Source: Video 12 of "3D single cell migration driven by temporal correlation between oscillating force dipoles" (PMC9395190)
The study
The authors film single fibroblasts in a soft, fibrous 3D matrix that was laid down by other fibroblasts and then cleared of them (cell-derived matrix). They track cell movement and matrix deformation, and use drugs against parts of the cytoskeleton to test what migration depends on.

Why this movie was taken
It is one of a set of drug treatments. NIH3T3 mouse fibroblasts in the matrix receive latrunculin A, which acts against actin polymerisation, at 1 µM (label at bottom left). According to the caption the drug is added at time 0; the methods say drug medium was added to the running experiment without removing the old medium. Single greyscale panel, apparently transmitted light (phase contrast or bright field; the paper does not say which for this movie), with no fluorescent marker visible. The granular background is presumably the matrix. The clock at top left is in hh:mm, from 00:00 to what appears to be 08:00 (last label hard to read). Frame interval not stated for this movie. Scale bar 25 µm.

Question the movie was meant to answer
How do cells in the matrix behave over time after latrunculin A is added, in position and in shape?

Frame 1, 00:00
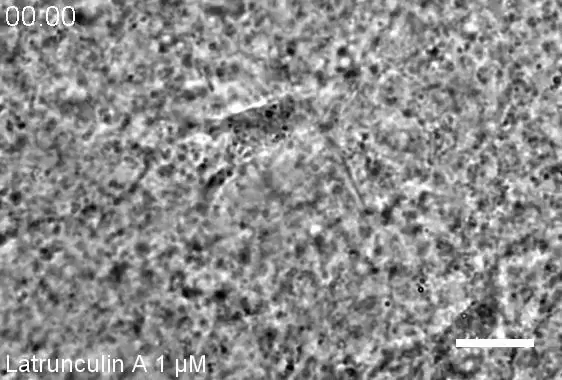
The fibroblast at the centre is still spread and polarised at the moment latrunculin A goes in. Its body is a tapered spindle roughly 30 µm long, with dark granules inside (probably vesicles or other organelles) and a sharp, bright upper edge, as expected of a cell pulled taut between attachments. Thin extensions seem to continue from its ends. A straight, narrow strand beyond one end and a dark streak below the body could be further protrusions or matrix fibres; one unlabelled frame cannot decide. A second cell probably lies near the scale bar. The granular surroundings are presumably the fibrous matrix left by earlier fibroblasts, and they hide much of the cell outlines.

In fibroblasts generally, actin polymerisation pushes protrusions out, integrin adhesions couple actin to fibres, and myosin II pulls on that network to move the body and deform the matrix. Microtubules and intermediate filaments also support elongated shapes. Latrunculin A binds actin monomers, so filaments that turn over are not replaced, and protrusion and contractile tension should both fail. The experiment therefore asks whether the cell can still move, and which parts of its shape persist, without a working actin network. This frame is the baseline and shows no visible drug effect yet.

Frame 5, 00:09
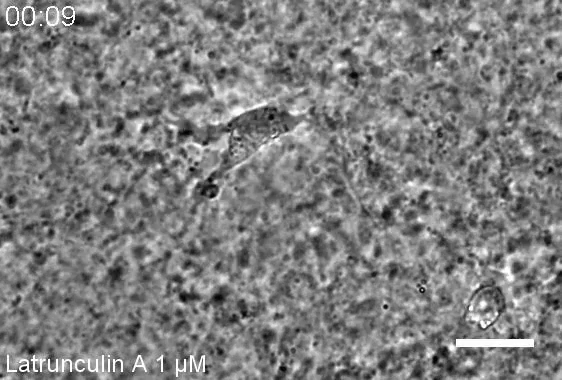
Both fibroblasts lose their taut shape within minutes and the matrix springs outward around them, as expected if latrunculin is dismantling the actin network that stretched the cells and pulled on the fibres. By 00:09 matrix patches on opposite sides of the central cell, about 80 µm apart, have separated by roughly 2 µm, and the matrix beyond the second cell recedes from that cell by a similar amount. This elastic relaxation is direct evidence that the cells had been holding the matrix contracted. A focus shift at the start may add to the measured amount, but would not by itself explain movement away from both cells.

The cell near the scale bar responds first: by 00:03 a clear outline with bright spots has emerged, and by 00:09 it is a compact oval about 12 by 15 µm. It has probably let go of the matrix and rounded; the spots could be small blebs or vesicles. The central fibroblast stays in place and thickens, yet keeps tapered processes, one now ending in a dark bulb, possibly cytoplasm pooled around a remaining attachment. Microtubules or adhesion to fibres could be holding these processes out. The dark streak looks like part of this process, so the cell was branched. The straight strand beyond the other end fades, through retraction, slackening or defocus.

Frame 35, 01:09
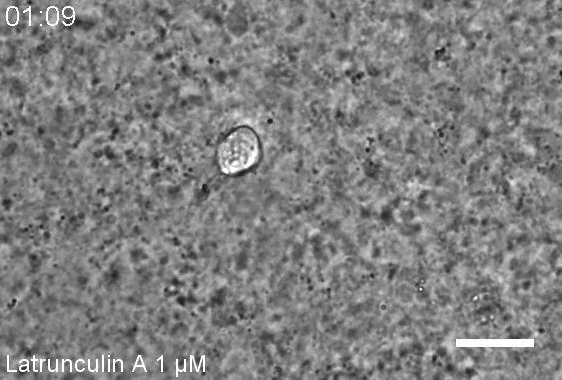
The central fibroblast can no longer hold its branched shape and collapses into a compact oval of about 14 by 16 µm, while the matrix finishes relaxing. Its tapered end opposite the branches is drawn in by 00:27 and the thick side process has largely emptied by 00:39. The body's centre shifts about 8 µm toward its former branches; with the processes drawn in, this is recoil rather than migration. The matrix on either side has by now spread apart by roughly 3–4 µm, most of it within the first quarter of an hour, so the traction that held it is largely gone. The dark bulb stays nearly in place and shrinks on a thinning thread, suggesting a remnant still stuck to the matrix. Any microtubule support for these processes only delayed their loss.

The rounded surface is not quiet: around 01:00 a corner pushes out about 2–3 µm on a side away from the branches and is taken back by 01:09, probably residual contraction squeezing a weakened cortex.

The second cell most likely swells and lyses. Between 00:33 and 00:48 it widens from about 13 to 16 µm while its bright interior fades, as if its cytoplasm were being diluted; by 00:51 its outline and bright edge are gone within one interval, leaving granules. The matrix around it keeps its sharpness, which argues against defocus.

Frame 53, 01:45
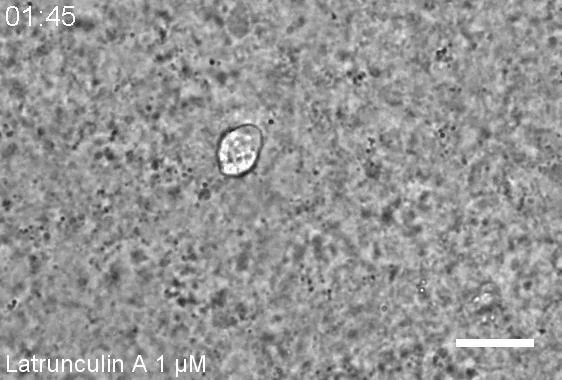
The central fibroblast has settled into a nearly static, rounded state: without new actin filaments it apparently can neither push a protrusion into the matrix nor pull on it. Over these 36 minutes its body goes nowhere beyond a slight drift shared with the surrounding matrix, which shows no obvious local deformation now that its early relaxation has nearly ended. The oval only flexes slightly, ending a little narrower and longer, and nothing extends from it. Its granules keep rearranging, so the interior is not frozen, though Brownian motion or microtubule transport could each explain this. A smoother, granule-poor zone recurs at the end away from the old branches, perhaps the nucleus or organelle-free cytoplasm. The sharp, bright outline suggests an intact membrane, so immobility need not mean death.

The bulb stays in place while its thread becomes barely traceable, consistent with a stuck, possibly severed remnant. The second cell's granules also persist where they were, still sharp, while no cell outline returns. That fits debris left by a lysed cell better than a cell that drifted away or sank out of focus.

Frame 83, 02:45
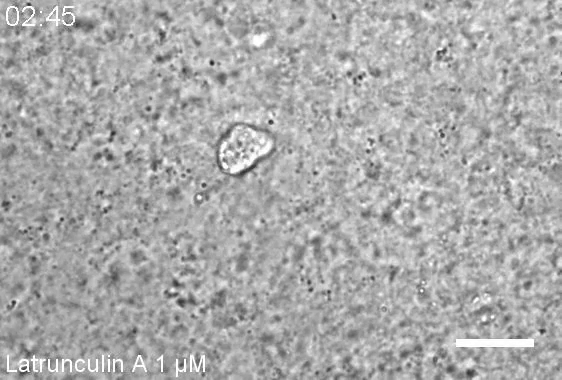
The central fibroblast stays in place but is not inert: its surface repeatedly yields and recovers without moving the body. The end away from the old branches bulges at 02:06, 02:24 and 02:45, with compact ovals at 02:15 and 02:36. The latest bulge reaches about 4 µm beyond the 01:45 outline, while the opposite side holds its position. This probably reflects residual actomyosin tension squeezing cytoplasm toward a weak part of the cortex, then partly restoring it; pressure changes or microtubule forces could also contribute. The brief corner near 01:00 was therefore not just the tail of the collapse: bulging has resumed and become repetitive after a quiet spell.

Such cycles need not produce migration if the bulges cannot grip and pull on fibres, and the nearby matrix shows no clear displacement. The smooth zone is distinct at 01:54 but much less so later, so granules are redistributing or the interior is turning.

The stranded bulb becomes a small, bright-centred sphere, probably a rounding membrane remnant. The second cell does not recover a clear outline.

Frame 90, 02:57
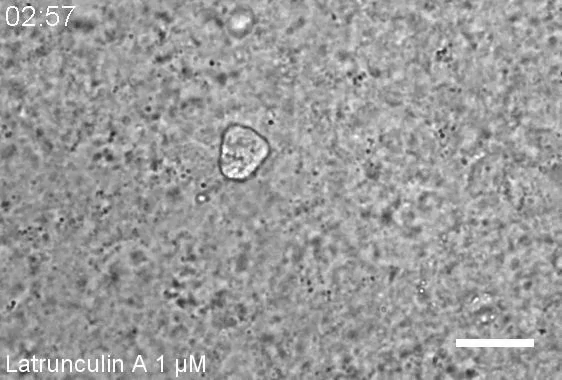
The central fibroblast withdraws its bulge and moves the volume elsewhere, so the deformation is again reversible and does not carry the body forward. The end away from the old branches pulls back by about 2 µm, mostly by 02:54. The concave flank beside it fills out between 02:48 and 02:54 as the lower side extends by a similar amount. The cell is now a rounded triangle. This fits cytoplasm being redistributed under a soft cortex, probably by leftover actomyosin tension, though osmotic or microtubule forces remain possible.

A smooth, granule-free pocket fills the bulge at 02:48, then granules spread back through the body. That pocket is probably cytosol that entered faster than organelles, as in blebs of other cells, and less likely the nucleus.

The stuck remnant and nearby matrix stay essentially in place, so these shape changes show no sign of traction. A separate rounded, bright object above the cell shifts about 8 µm, perhaps a loose cell or debris drifting passively.

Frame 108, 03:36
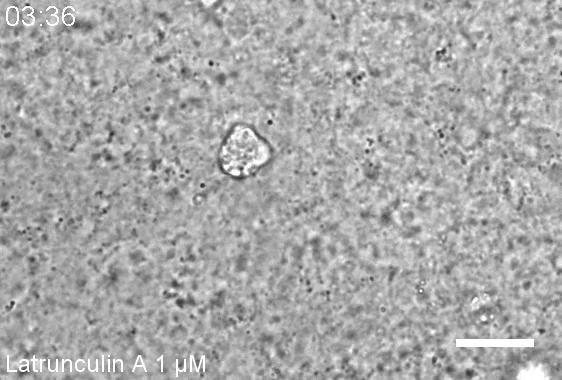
The central fibroblast goes through another bulge cycle on the side away from its old branches, and again its body stays where it was. The earlier bulge relaxes into a compact, squarish outline by 03:09. A new one appears by 03:24 and by 03:27 is a smooth dome reaching about 2 µm beyond that outline, while granules crowd the opposite, branch-side half, whose margin turns bumpy and indistinct. By 03:36 granules have spread back and a smaller smooth pocket remains.

This repeated sorting strengthens the view that cytosol enters the bulge ahead of the organelles. The recurrence on one side suggests a persistently weak cortical region, probably pressurised by residual contraction elsewhere, though osmotic or microtubule forces remain possible. The beaded margin could be small blebs, or that side tilting out of focus.

Nearby matrix landmarks stay in place, so there is still no sign of traction. The stuck remnant also stays put and keeps its bright centre and dark rim, like a small sealed sphere of membrane. A rounded, bright body, perhaps a loose cell, begins to enter the field beyond the second cell's granules.

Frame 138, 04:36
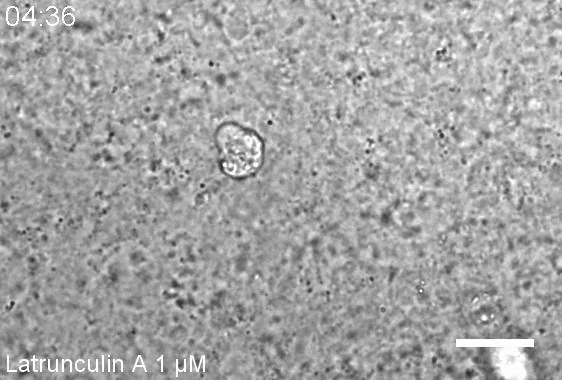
The central fibroblast shifts its bulging from the side away from its old branches to the neighbouring flank, still without carrying the body through the matrix. The old bulge keeps a blunt corner until 04:03 and is withdrawn by 04:06, as a smooth lobe swells on the flank between that side and the old branches. By 04:12 this lobe stands about 4 µm beyond the earlier outline. It eases into a longer oval by 04:24, then the flank yields again a little nearer the branches, ending at 04:36 as a rounded lobe set off by a shallow neck while the opposite margin holds.

Granules again lag behind the lobe, consistent with cytosol flowing in first. The bulge site seems to slide round the cortex over these minutes rather than staying at one weak region, probably as residual contraction redistributes, although the cell might partly be turning. Neighbouring matrix landmarks and the stuck remnant hardly move, so traction remains undetected.

The second cell's granules sit within a faint ring, which could be a membrane ghost left after lysis. The rounded, bright body beyond them comes about 8 µm further into view and changes outline, perhaps another detached cell.

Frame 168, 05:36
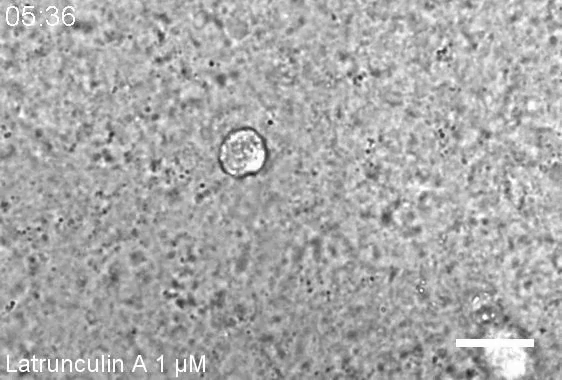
The central fibroblast takes its lobe back and settles into an almost perfect sphere, again without travelling through the matrix. The lobe and its neck flatten by 04:45, and by 04:54 the outline is round, about 15 µm across, with granules throughout. Afterwards it shows only shallow facets and, at 05:36, a small notch on its lower margin, and its centre stays within about 1 µm of where it was.

A sphere is the shape a cell takes when surface tension acts evenly and no adhesions hold it out. Residual contraction has therefore probably weakened or become more uniform, so pressure no longer finds one weak spot. This may be only a pause, and brief bulges could have been missed. The sharp outline and retained granules argue against lysis.

The stuck remnant loses its bright centre and becomes a dark, comma-shaped body at the same spot, so the membrane sphere has probably collapsed or tilted rather than left. Nearby matrix landmarks and the second cell's granules hold their places, so traction remains undetected.

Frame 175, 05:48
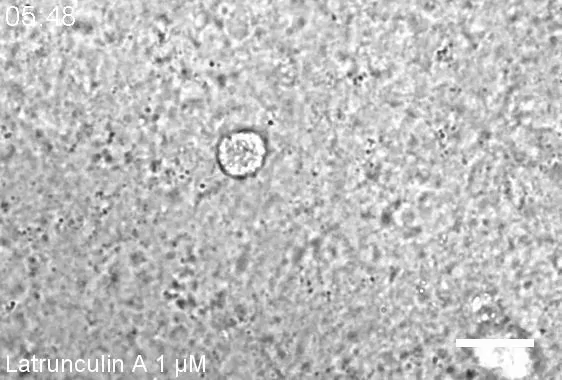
The central fibroblast stays nearly spherical and in place, but its surface and interior are still active, so a round outline does not mean that its surface forces are perfectly even. At 05:36 and 05:39 a smooth, granule-poor crescent lies under the margin away from the old branches, with a blunt facet at 05:39. By 05:45 granules have spread back, and by 05:48 the outline is round again. This resembles a weaker version of the earlier bulges, with cytosol probably shifting under a soft cortex, although a turning interior could look similar. The centre moves less than about 1 µm and matrix landmarks hold, so traction remains undetected.

On the branch side the dark remnant draws out into a wedge, and a faint strand beyond it becomes traceable by 05:48. Because the wedge sits exactly where the stranded bulb has been, it is probably that remnant spreading or turning along an old tether or fibre, made clearer by a brightness or focus change, rather than a new protrusion.

Beside the second cell's granules, a bright body changes outline, perhaps an out-of-focus rounded cell or loose debris.

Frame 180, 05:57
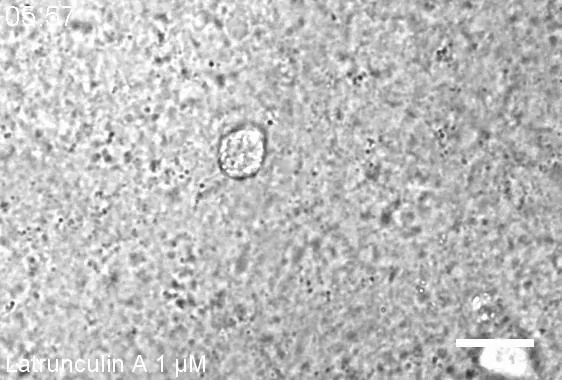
The central fibroblast breaks its near-spherical pause with another bulge on the side away from its old branches, then takes most of it back without moving the body. That margin turns into a blunt corner at 05:51. By 05:54 it reaches about 3 µm beyond the 05:48 outline and the cell is a tilted oval, while the branch-side margin holds. By 05:57 the cell is compact and squarish again, with about 1–2 µm of the extension left. The sphere was therefore a lull, and the return to a site used earlier suggests the cortex there often yields, though not exclusively. Residual contraction probably drives the swelling, but osmotic or microtubule forces remain possible.

The wedge-shaped remnant and its strand on the branch side stay put as the cell lengthens and shortens along nearly the same line, so they show no sign of being pulled. Whatever holds the remnant to the matrix no longer seems to connect mechanically to the body. Nearby matrix landmarks also hold.

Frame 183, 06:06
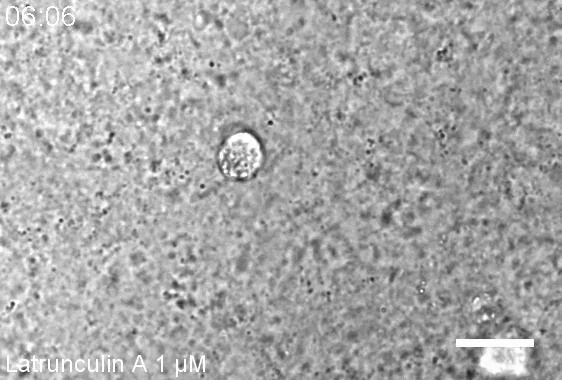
The central fibroblast goes through a fast bulge cycle in which the weak site seems to travel around the cortex, and again the body gains no ground. By 06:00 the side away from the old branches swells into a blunt, smooth-ended cone. By 06:03 that corner has drawn back, and a pale cap about 3–4 µm deep stands on the neighbouring flank, stretching the cell to roughly 19 µm. By 06:06 the cell is nearly spherical, about 15 µm across, while its opposite margin has held throughout.

A sharp curved boundary separates the cap from the granular cytoplasm, as in blebs of other cells, where membrane lifts off and fluid enters before organelles. It could be cortex left behind or simply the edge of the granules. A smooth crescent remains at 06:06, so mixing is incomplete. The granules behind the cap keep roughly their angular positions, so the bulge probably moves around the cell rather than being carried by rotation of the whole body.

The branch-side wedge fades in place and matrix landmarks hold, again without visible traction.

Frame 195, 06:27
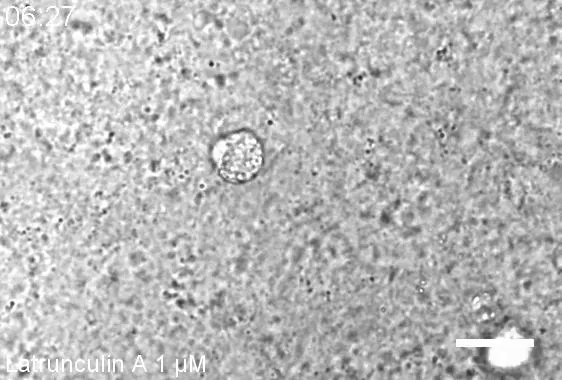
The central fibroblast moves its bulging from the side away from its old branches to the neighbouring flank, and still its body stays put. At 06:09 the smooth crescent is still under the side away from the branches, with granules crowded opposite, and by 06:12 they have begun to mix back. The flank then pushes out a blunt corner at 06:15, rounds up by 06:21 and yields again from 06:24. At 06:27 a smooth cap extends about 2 µm beyond the 06:06 outline, while the opposite margin holds.

Two bulges on this flank, separated by a near-spherical stage, suggest its cortex recovers only briefly before pressure, probably from residual contraction, reopens it. Osmotic or microtubule forces remain possible. The body also looks slightly larger at 06:27, but a focus shift in that frame means I would not call it swelling.

The branch-side wedge reappears in the same place, consistent with a stuck membrane remnant or tether, and matrix landmarks hold, so traction remains undetected.

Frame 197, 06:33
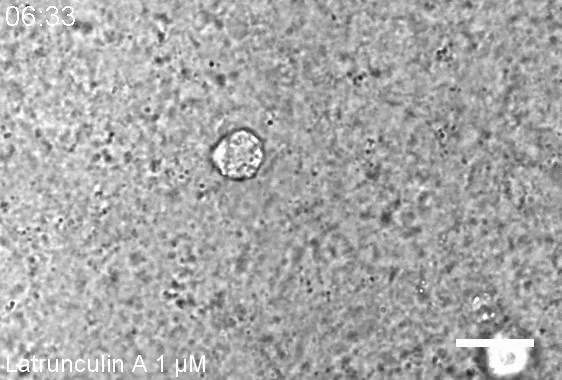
The central fibroblast keeps the bulge on the same flank but reshapes it, and again its body gains no ground. The broad smooth cap of 06:27 narrows into a blunt cone by 06:30 and persists at 06:33. Its tip advances little or not at all, while the margin beside it straightens and the opposite margin holds. Granules still lag behind the tip, though the smooth pocket looks smaller by 06:33, so cytoplasm is probably mixing back in. A cortex recovering first around the bulge's shoulders could produce this taper, as could a tether at the tip, but no matrix landmark is visibly pulled. The lower margin lies about 1 µm further in, so the slightly larger body at 06:27 was not sustained swelling.

The bright body beside the second cell's granules loses its pointed top, becomes rounder and shows internal texture. This favours a rounded cell over debris, although a focus change could contribute. The second cell's granules stay in place.

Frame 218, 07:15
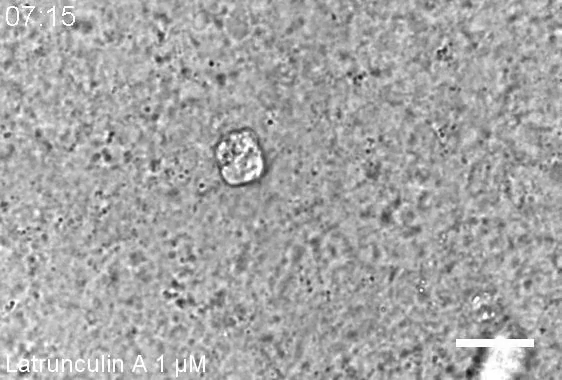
The central fibroblast forces out its clearest lobe so far, and the bulge then slides around its surface, so vigorous shape change more than seven hours into latrunculin still brings no lasting travel. The blunt cone of 06:33 persists at 06:39, and by 06:45 it is a smooth, necked lobe reaching about 4–5 µm further, while the granular body and opposite margin hold. That advance makes a tethered tip an unlikely reason for the cone; more probably the cortex there gave way under internal pressure.

The lobe shrinks by 06:51 but does not simply vanish. The most extended point passes across the branch-facing side at 06:54–06:57, stands as a rounded, notched lobe beyond it at 07:00, and reaches the opposite flank as a pointed lobe at 07:12, pulsing as it goes. It covers about a third of the circumference in half an hour, then partly retracts, leaving a squarish cell about 15 by 19 µm at 07:15. The granules keep nearly the same angular positions, so the whole cell is probably not rotating; a weak zone or contraction wave moving through a patchy cortex fits better. Travelling contraction waves are known from mouse embryo cells, where low-dose latrunculin A made them more often visible [PMC8982894], although those are much faster.

Nearby matrix landmarks move less than about 0.1 µm, so traction remains undetected. The bright body beside the second cell's granules elongates, probably a rounded cell deforming, though focus could contribute.

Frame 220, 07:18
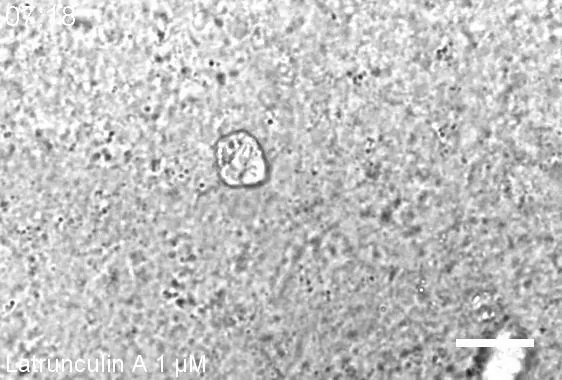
The central fibroblast shifts its bulging slightly around the cortex again, with no gain in position. In three minutes its squarish outline becomes a lopsided, rounded polygon: the lower corner away from the old branches pushes out by about 1–1.5 µm, the shoulder above it slopes inward, and the branch-side margin holds. A smooth, granule-poor patch lies inside the new corner while coarse granules stay crowded toward the opposite upper side, so cytosol is probably again entering the yielding region ahead of the organelles. Residual contraction on a patchy cortex remains the likeliest driver, but the step is small and the whole field brightens with a slight focus change, which may exaggerate the outline.

The branch-side strand becomes traceable again in the same place with that optical change, which supports a passive fibre or old tether over a new protrusion. Matrix landmarks and the second cell's granules hold, so traction remains undetected.

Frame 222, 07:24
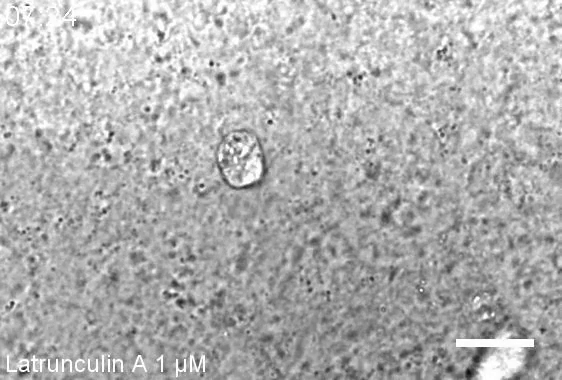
The central fibroblast takes back its latest bulge and relaxes into a smooth oval, again without moving through the matrix. The lower corner away from the old branches still stands out at 07:21, although the lower margin has already rounded. By 07:24 that corner has withdrawn by about 1 µm, leaving a cell of roughly 15.5 by 19 µm. Granules look more evenly spread at 07:21, but a smooth patch remains inside the former corner at 07:24, so cytosol and organelles have probably only partly remixed. This fits a soft cortex recovering locally, perhaps through residual contraction or simply surface tension once pressure falls. The field also dims and focus shifts, so small outline differences are uncertain.

The branch-side strand fades in place as the optics change, which adds little evidence about its identity. Matrix landmarks and the second cell's granules hold their positions, so traction remains undetected.

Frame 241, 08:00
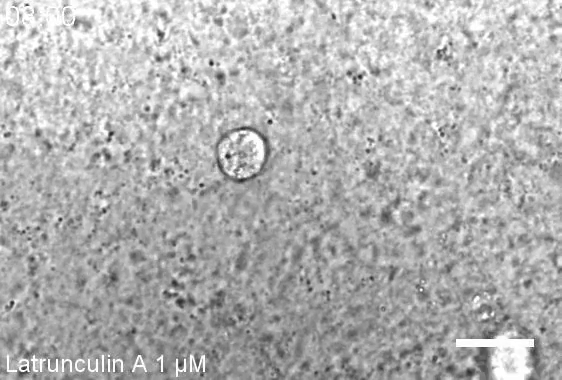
The central fibroblast completes one more round of bulging and ends the eight hours as a sphere about 16 µm across, without having migrated. The side away from its old branches begins to push out by 07:27, and by 07:33 the lower end also narrows into a rounded lobe. That lobe gives way as the first side grows: by 07:39 it is a blunt cone about 3 µm beyond the 07:24 outline, with smooth cytoplasm at the tip and granules crowded behind. The cone is gone by 07:48, and the lower end has also drawn in by about 2 µm. Small facets at 07:54 smooth out by 08:00.

Residual contraction on a weakened cortex remains the likeliest driver, though no frame shows actin or myosin directly. The final sphere may be another lull, since the one near 05:36 was. It looks about 1 µm wider than that earlier sphere, which could be slow swelling or a focus difference. The sharp outline and retained granules argue against lysis.

Matrix landmarks again hold, so the cell still deforms itself but shows no detectable traction. This fits migration needing intact actin to couple force to fibres. The bright body beside the second cell's granules rounds, then lengthens again, probably a rounded cell deforming.

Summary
Fibroblasts in a fibrous matrix hold their shape and move by pushing with actin polymerisation, gripping fibres through adhesions and pulling with myosin. Latrunculin A sequesters actin monomers, so that machinery should fail. At 00:00 the central cell is a spread, branched spindle. By 00:09 both fibroblasts have lost their taut shape and the matrix has sprung outward around them. It spreads by about 2 µm at first and roughly 3–4 µm by 01:09 across some 80 µm, as expected when traction is released. By 01:09 the central cell has recoiled into an oval about 8–10 µm from its original body, and a process remnant stays stuck behind. The second cell swells from about 00:33 and loses its outline by 00:51, leaving sharp granules, so it has most likely lysed.

A brief bulge already appears near 01:00. From about 01:45 the central cell stays within a few micrometres but keeps deforming. Bulges of about 2–5 µm form and retract (02:45, 04:12, 06:03, 06:45), often with smooth cytoplasm ahead of the granules, and near-spherical lulls come between (04:54–05:36, 08:00). Residual contraction under a weakened cortex is the likeliest driver, though osmotic or microtubule forces remain possible. In other work, myosin II drives shape fluctuations of 3T3 fibroblasts suspended without a substrate [PMC4275901].

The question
After latrunculin A, the central fibroblast loses its spread shape within about an hour and does not migrate for the remaining seven. Its only sizeable displacement is the early recoil, best seen by comparing 00:00 with 01:09. After that, 02:45, 05:48, 06:33 and 08:00 show almost the same position, with shape alternating between bulged and spherical. The matrix relaxes early, and afterwards landmarks beside the cell hardly move during even the largest bulges, so the cell first lets go and then pulls no more.

The movie answers clearly for this cell, but only partly in general. It follows one cell reliably, with no pre-drug track, vehicle control or washout. The companion movies help: a nocodazole-treated cell stays spread for 12 hours, and a blebbistatin-treated cell still has long processes after three hours, so rapid, complete rounding is not a general result of adding a drug. Together this supports a need for intact actin, but cannot separate lost protrusion from lost adhesion or contraction.

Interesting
1. The matrix springs away from both cells, mostly within the first quarter of an hour. The cells had probably stored elastic energy in it, as fibroblasts do in other deformable fibre matrices [PMC6414652]. I am confident of the outward movement and fairly confident of the cause: the matrix also moves outward after blebbistatin but not after nocodazole in the companion movies, though a focus shift at drug addition may add to it. Imaging labelled fibronectin before and after the drug, with a vehicle control, would test this.

2. The bulge travels around the cell, most clearly from 06:42 to 07:12, when it covers about a third of the circumference. The granules do not turn with it, so in-plane rotation of the cell is unlikely, and a weak zone or contraction wave moving through the cortex is the better guess. I am confident of the travel, but only moderately of the cause. Imaging labelled actin, myosin and membrane at shorter intervals, then adding blebbistatin or an osmotic shift, would separate the drivers.

3. The process remnant stays in place after the body rounds, becomes a bright-centred sphere by 02:45 and, from about 04:45, a dark wedge that remains faintly traceable for hours. Some adhesions may outlast the actin that loaded them, leaving a severed membrane fragment. I have low to moderate confidence, because entanglement in fibres could also hold it. Imaging paxillin, integrin and a membrane marker would test this.

